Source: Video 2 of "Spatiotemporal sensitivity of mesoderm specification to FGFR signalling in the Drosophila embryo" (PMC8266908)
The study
The authors built Opto-htl, a light-activated version of the FGF receptor Heartless. The receptor's cytoplasmic part is fused to CRY2-mCherry, which clusters under 488 nm blue light, and is anchored to the membrane. They use it to control FGFR signalling in the mesoderm in dose, space and time.

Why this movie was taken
It is the dark condition of a hatching-rate assay; other movies show embryos under blue light. The embryos are twi::Gal4>Opto-htl, so the construct is expressed in the mesoderm, but the light source is covered with amber paper to block 488 nm light. Imaging is bright-field on a stereomicroscope at 25 °C, from stage 5 onwards. No fluorescent marker is shown; the red-orange background fits the amber filter. Single panel, starting with 16 embryos in a four-by-four array. The printed clock runs from 00:03 to 21:51, read as hours:minutes, so about 3 min per frame (437 frames). No scale is given.

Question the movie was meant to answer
How do embryos carrying Opto-htl develop when blue light is blocked, and what proportion of them, if any, hatch?

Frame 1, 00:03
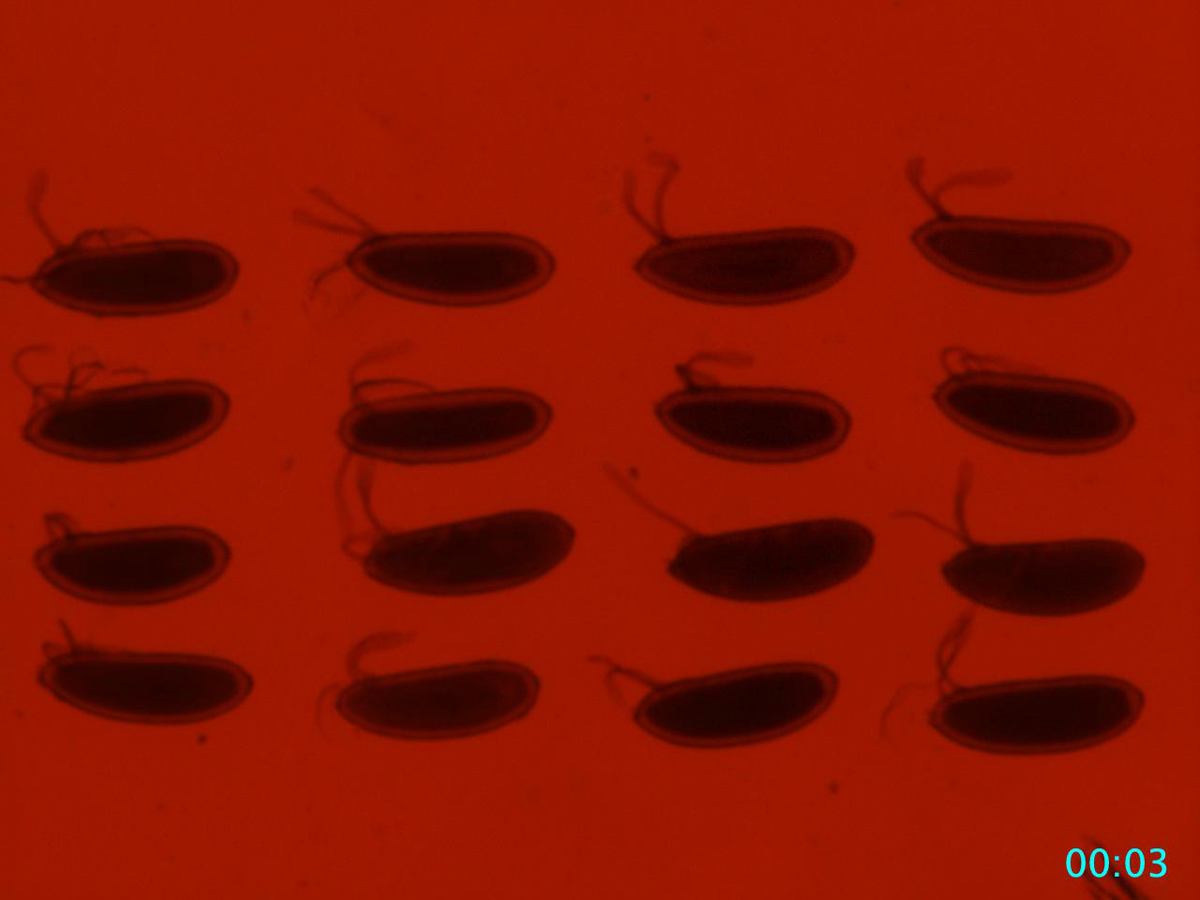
Each of the sixteen embryos is developing inside its own eggshell, living on maternal yolk. The paired dorsal appendages mark the anterior, dorsal end. In normal development, ventral cells expressing Twist fold inward as mesoderm at gastrulation. The ligands Pyramus and Thisbe then activate the FGF receptor Heartless, so mesoderm cells spread dorsally over the ectoderm and later contribute to heart and muscle. At 25 °C a wild-type embryo hatches roughly a day after laying.

Here twi::Gal4 adds Opto-htl to the mesoderm, presumably alongside the embryo's own Heartless. Without blue light, CRY2 should stay unclustered and the added receptor largely silent. The experiment therefore tests whether carrying the construct is itself harmful: leaky signalling could disturb mesoderm development and reduce hatching.

Most embryos are now at or near the cellular blastoderm stage. A smooth, translucent rim, the peripheral cell layer, surrounds a light-blocking yolk mass, with no obvious folds. Three neighbours in the third row are older and already gastrulating. They lack the rim; an oblique cleft crosses the last one about a third of the way back, where the cephalic furrow forms, and the dorsal surfaces of the other two are notched, probably by dorsal folds. Mesoderm and receptor activity are not visible, so the readout will be morphology, movement and hatching.

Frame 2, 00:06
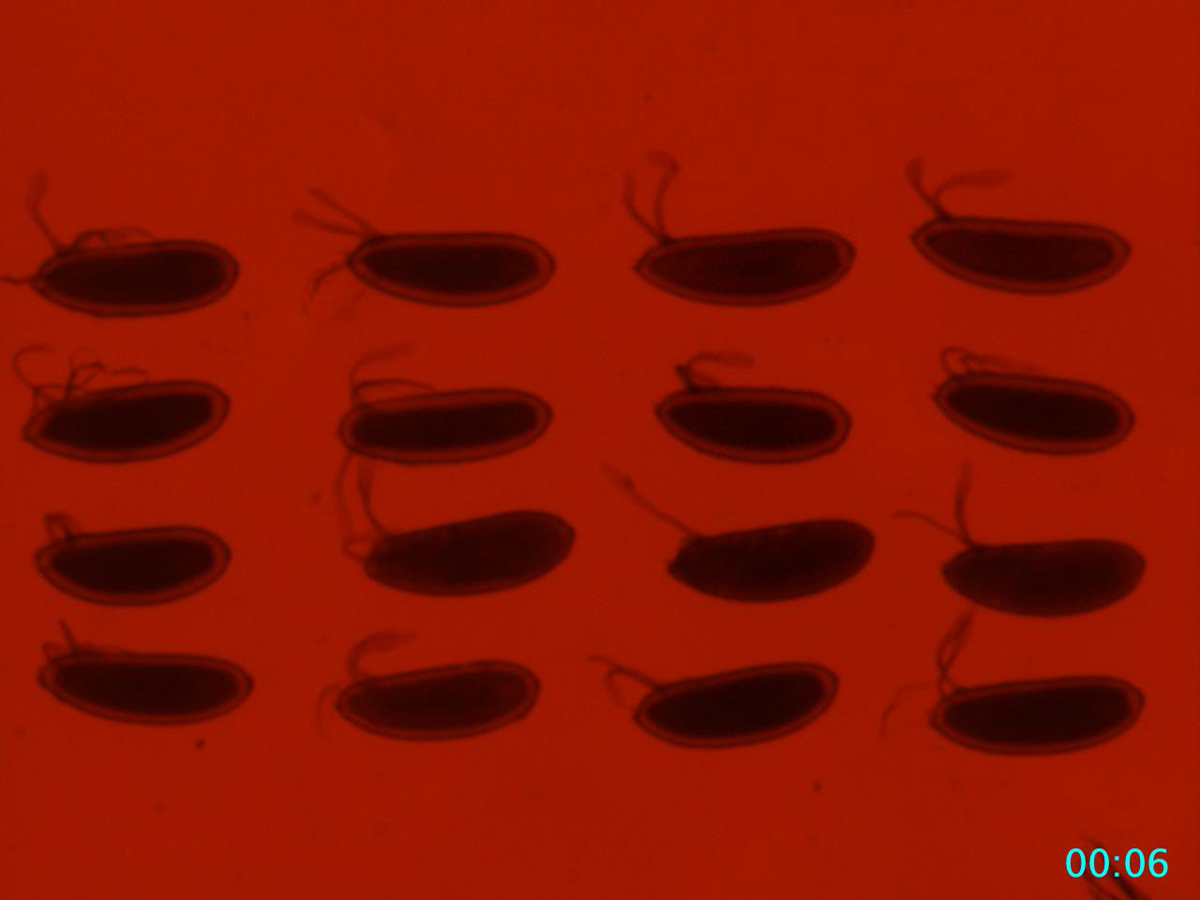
The embryos show no clear change over these three minutes. Thirteen of them keep a smooth, unbroken peripheral layer around the yolk, with no visible cephalic fold or shift of cells at the posterior pole, so there is no sign that gastrulation has begun in them.

That fits stage 5. In wild-type embryos, cellularisation takes roughly an hour at 25 °C, as membranes grow inward between the cortical nuclei, slowly at first and then faster. A few micrometres of membrane growth would not show at this magnification. If these embryos are on that schedule, the mesoderm has not yet folded inward, and its Heartless-dependent spreading still lies ahead. Their stillness therefore says nothing yet about whether unlit Opto-htl is harmless.

The three older third-row embryos remain in gastrulation. The cleft across the last one and the dorsal notches in the other two persist with slightly altered outlines, as expected of epithelial folds that deepen and shift over minutes. In these embryos the mesoderm has probably already been internalised, but it cannot be seen.

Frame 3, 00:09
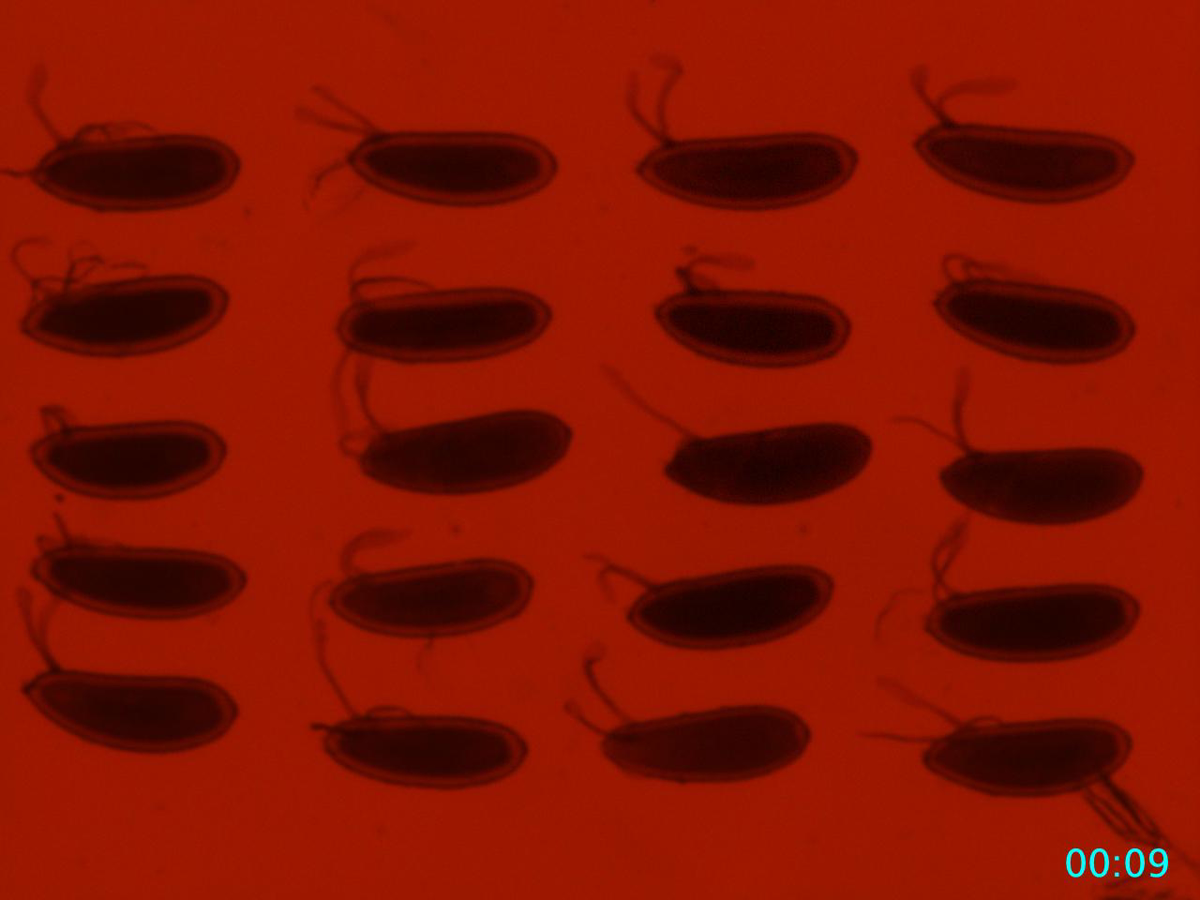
The embryos already in the array show no large developmental step. The thirteen with a translucent rim keep it continuous around the yolk, and no cephalic furrow or posterior shift of cells is visible in them, which still fits cellularisation before the mesoderm folds inward. The whole array has moved together, so that displacement is not embryo movement.

The assay population has grown from sixteen to twenty. Four embryos now lie in a fifth row where the previous frame showed empty surface, so they were probably placed there by the experimenter, and any hatching proportion should count them. The first two newcomers have a clear peripheral layer and the fourth a less distinct one. The third has only a thin rim but also a smooth surface without folds, so it is more likely a younger blastoderm than a gastrulating embryo.

The three third-row embryos are still remodelling. The dorsal notch of the middle one stays distinct, while the cleft across the last one has softened, as folds do when the germ band starts to lengthen. Nothing here tests Opto-htl leakiness.

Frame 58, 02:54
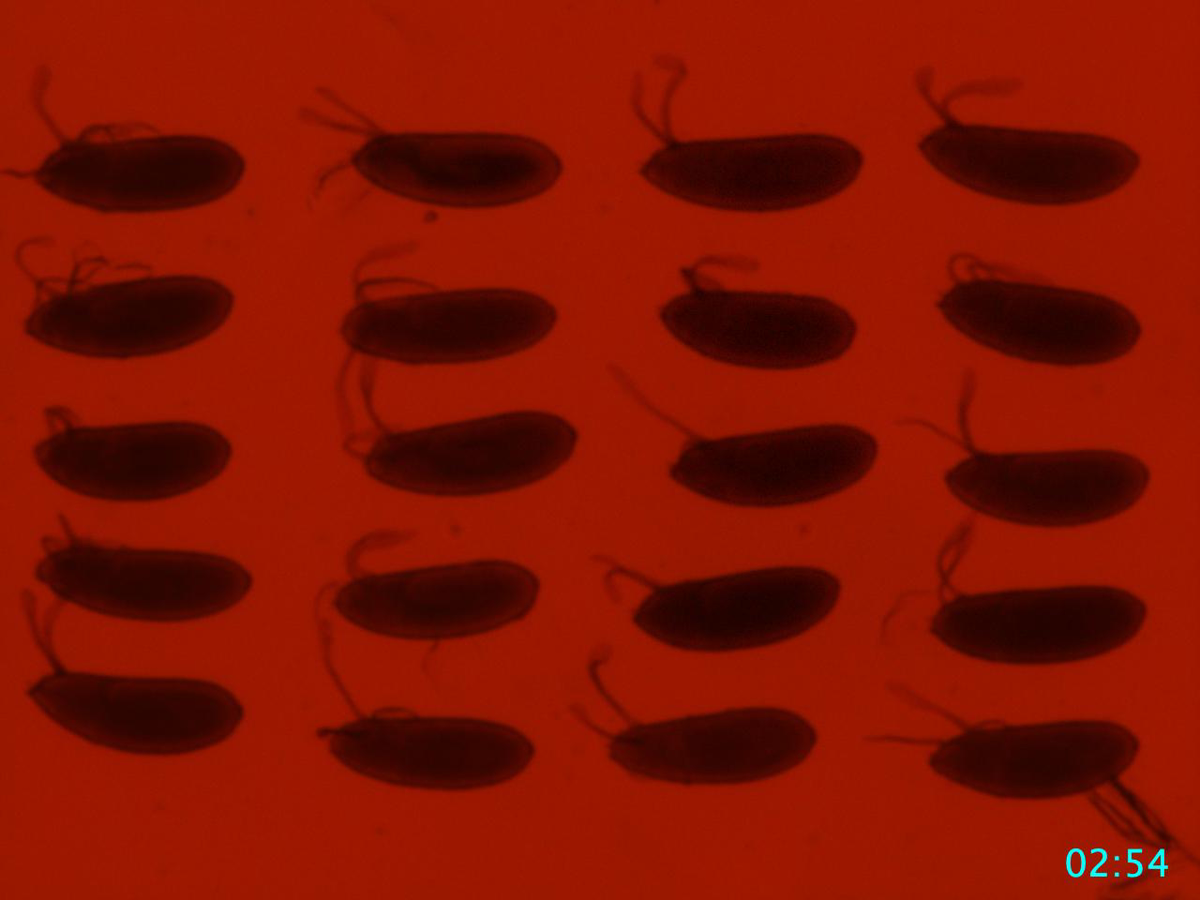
All twenty embryos have passed through gastrulation and entered germ-band extension, each on its own schedule. The peripheral rim breaks up first in the second embryo of the second row, at about 00:18, and last in the third newcomer of the fifth row, at about 01:39, so the set spans nearly an hour and a half, with the three third-row embryos older still. In several, such as the third of the second row, the posterior plate of cells tilts dorsally, an oblique cephalic furrow cuts in and transverse dorsal folds follow within minutes.

The second embryo of the first row shows this most clearly because its tissue is unusually transparent. Its posterior cells shift dorsally at 00:48, the cephalic furrow forms by about 00:57, and the pale germ band then lengthens along the dorsal side, pressing the yolk into a dense ventral mass. That is normal germ-band extension seen from the side.

In wild type, mesoderm invagination does not need Heartless, but the collapse and spreading that follow do (PMC3634451). These early movements are therefore a weak test of leaky Opto-htl, and the spreading itself is invisible here.

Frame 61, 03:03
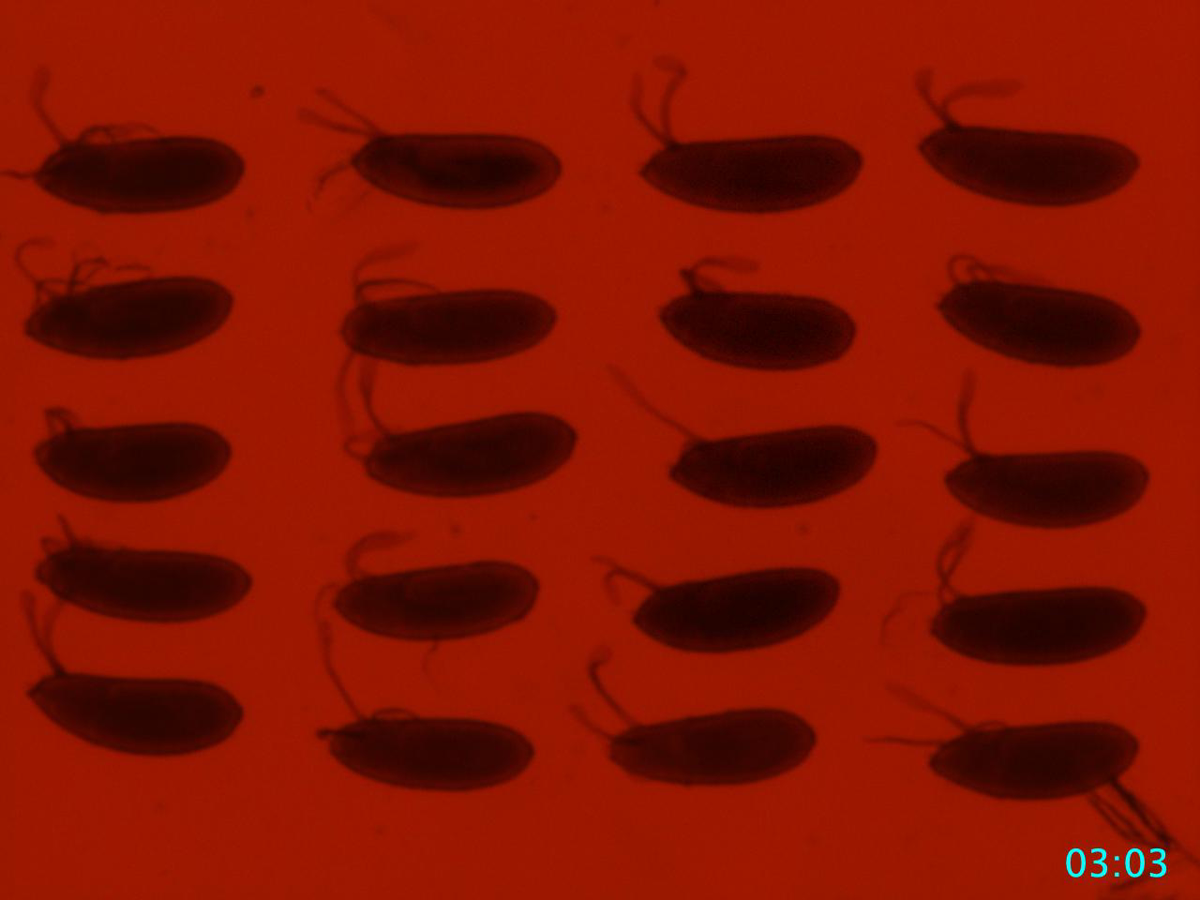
The embryos make no clear developmental step over these nine minutes. Their yolk outlines and surface contours stay essentially the same, with no new furrow and no sign of germ-band retraction or body movement. That fits a slow phase: about three hours after stage 5, wild-type embryos at 25 °C are around stages 10 to 11, with the germ band extended for a long period while cells divide and take on fates.

In wild type, the mesoderm has by then largely spread dorsally under Heartless. Its leading cells receive Dpp from the dorsal ectoderm and become heart and visceral muscle precursors. None of this can be resolved here, so the quiet interval neither supports nor excludes leaky Opto-htl signalling.

The second embryo of the first row, the most transparent, shows the arrangement best: pale germ-band tissue runs along the ventral side, around the posterior end and forward along the back, enclosing the dense yolk. Its pattern holds steady, as expected while the germ band stays extended.

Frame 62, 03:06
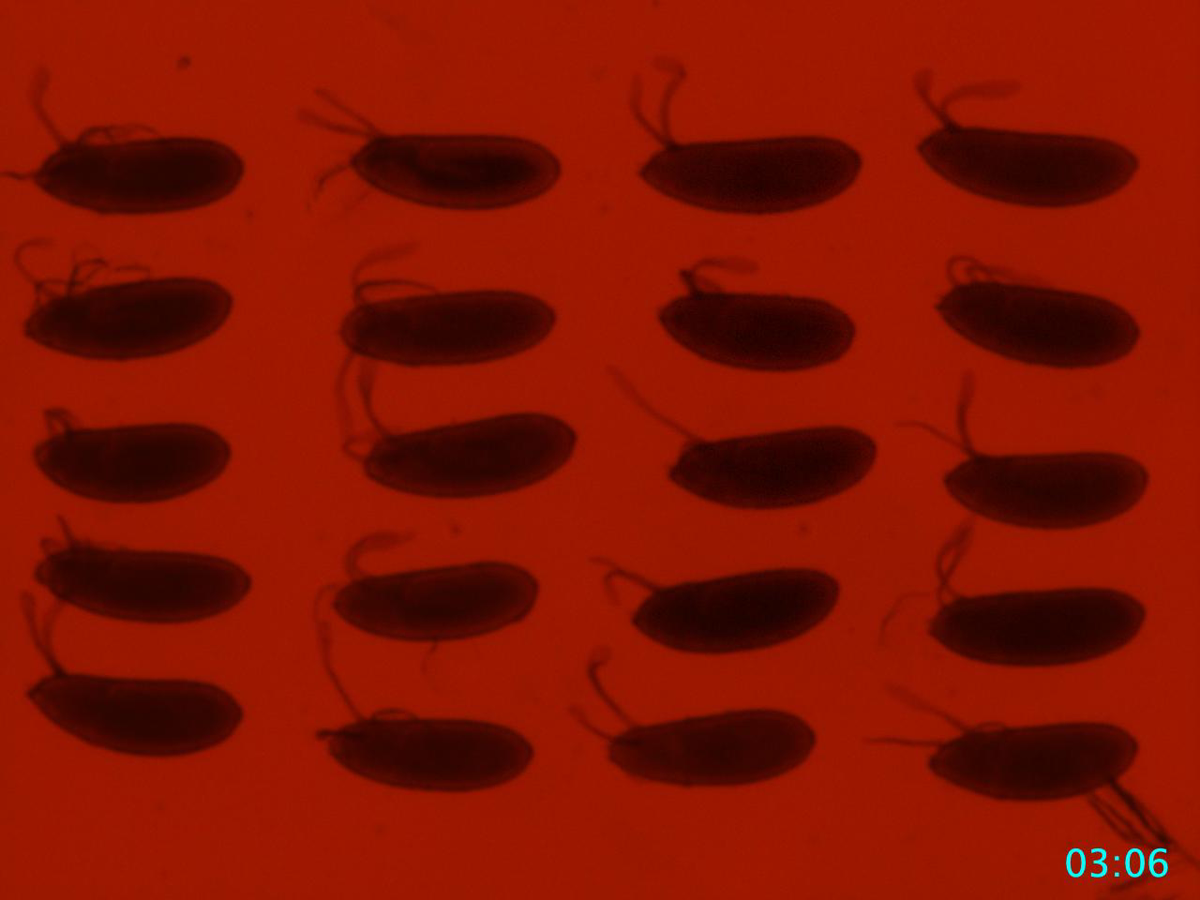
The embryos make no clear developmental step in these three minutes. All twenty keep the same yolk outline and surface contour, with no new furrow and no retraction of tissue toward the posterior, so they are probably still in the extended germ-band phase. Cell divisions and fate decisions, including those in the mesoderm, would continue at this stage without reshaping the whole embryo, and this view cannot resolve them.

In the transparent second embryo of the first row, a pale streak lies along the dorsal side of the yolk. It is probably the folded-over end of the germ band together with the gut primordium it carried inside. Its slightly sharper outline here is too small a change to count as a new movement.

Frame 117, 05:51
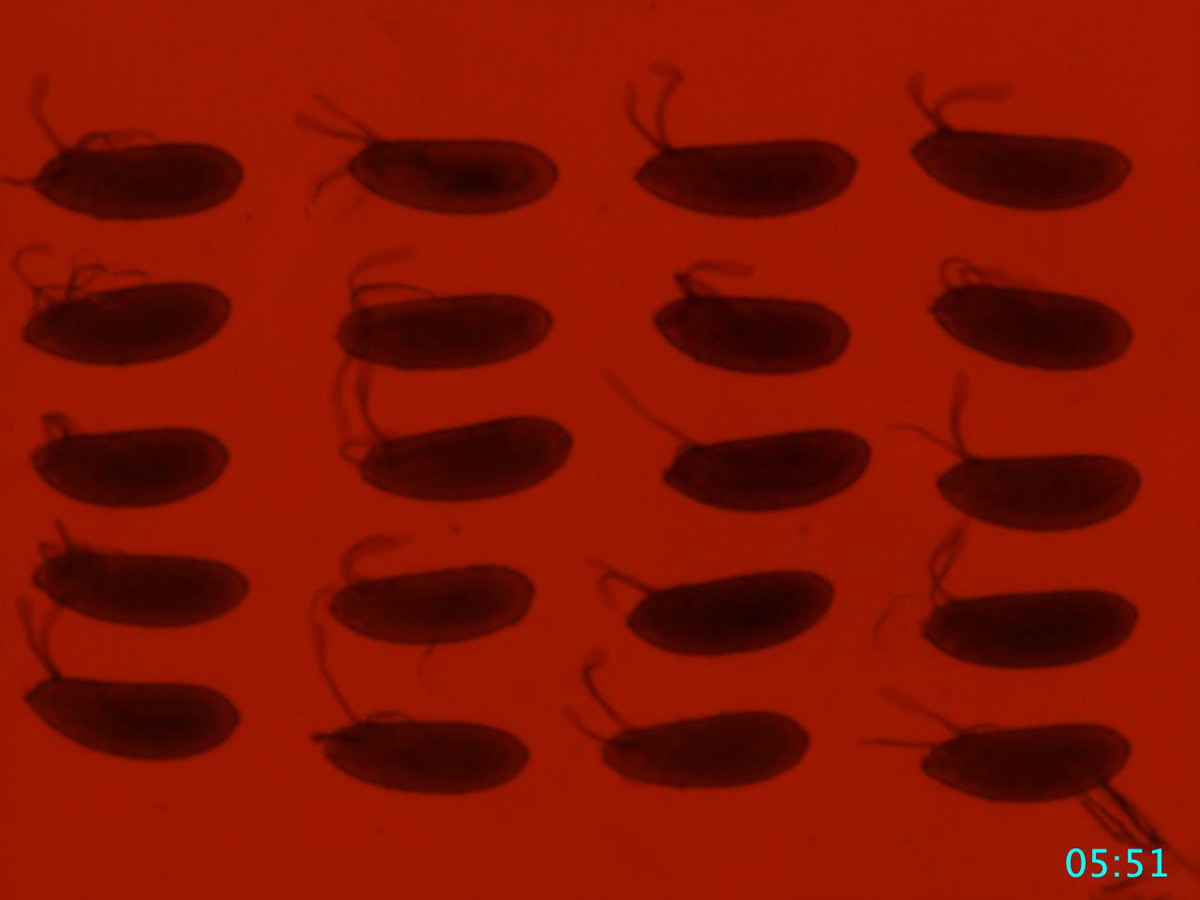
Most embryos remain germ-band extended for much of this period, and the older ones now begin germ-band retraction. The transparent second embryo of the first row shows it best. Until about 05:30 its yolk stays packed ventrally and posteriorly beneath a pale dorsal germ band; by 05:51 the dark yolk begins to spread toward the back. In wild type, the dorsal part of the germ band shortens around the posterior pole to the ventral side, leaving yolk under the thin amnioserosa. In the last embryo of the third row the pale ventral band widens below the yolk at the same time. Elsewhere the yolk becomes a less uniform shadow with a paler margin. No embryo shows clear muscle-driven movement or has left its shell.

The second first-row embryo formed its cephalic furrow about five hours ago, close to the wild-type interval before retraction at 25 °C, so the early schedule appears normal without blue light.

In wild type, Heartless also helps specify heart and muscle progenitors and guides caudal visceral mesoderm along the trunk visceral mesoderm (PMC3634451). Normal-looking retraction cannot show whether unlit Opto-htl disturbs these steps.

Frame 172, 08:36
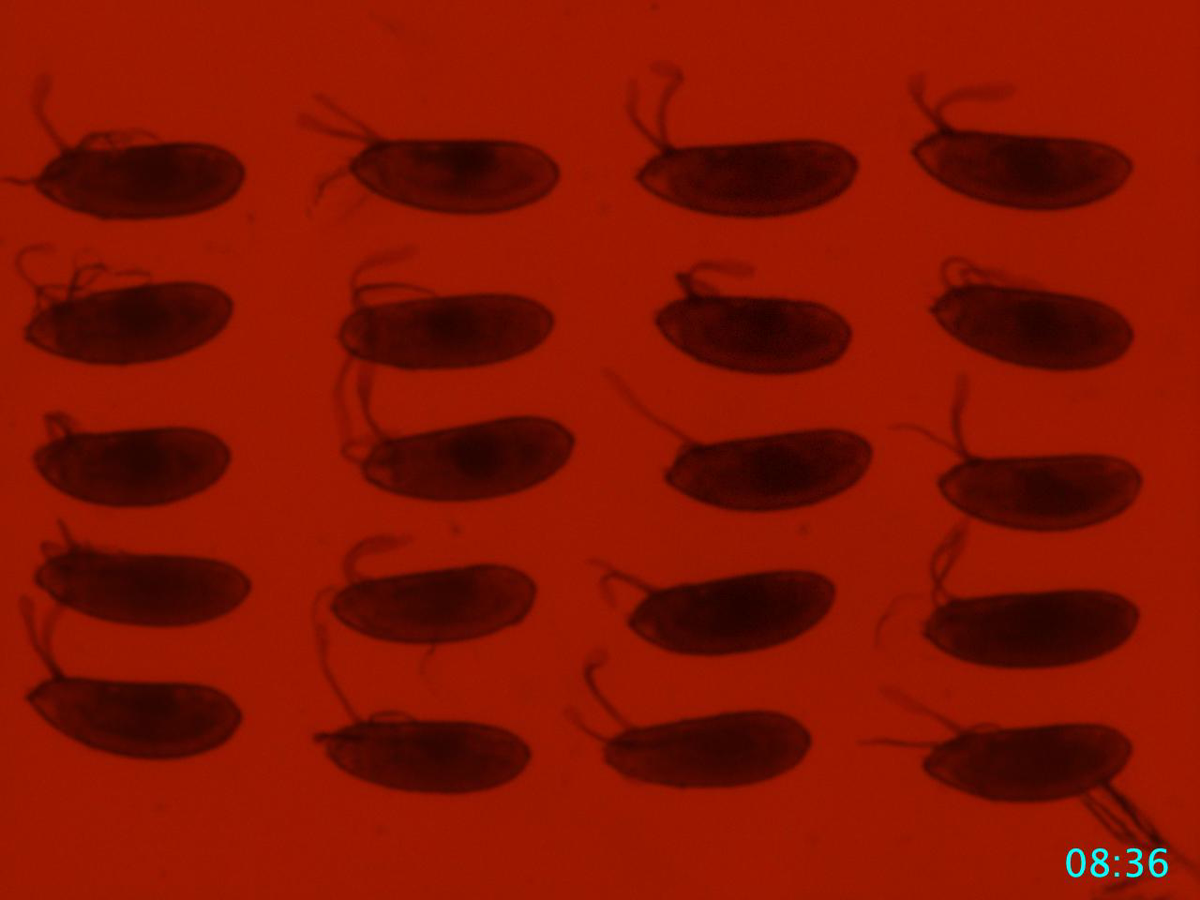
Germ-band retraction finishes in the older embryos, and the midgut then probably closes around the yolk. In the second embryo of the first row the dark yolk swings from the ventral posterior to the dorsal mid-body by about 06:45, with pale segmented tissue now ventral, as expected once the germ band has shortened. From about 07:15 the yolk of most embryos gathers into a compact mid-body mass, clearest in the second embryo of the third row, while both ends grow paler. Several fourth- and fifth-row embryos remain more uniform, in keeping with their later gastrulation.

In wild type, midgut endoderm migrates and spreads over visceral mesoderm, whose formation needs Heartless. Apparently orderly yolk compaction is therefore indirect evidence that unlit Opto-htl has not grossly disrupted this tissue, though heart and muscle remain untested. No embryo has hatched.

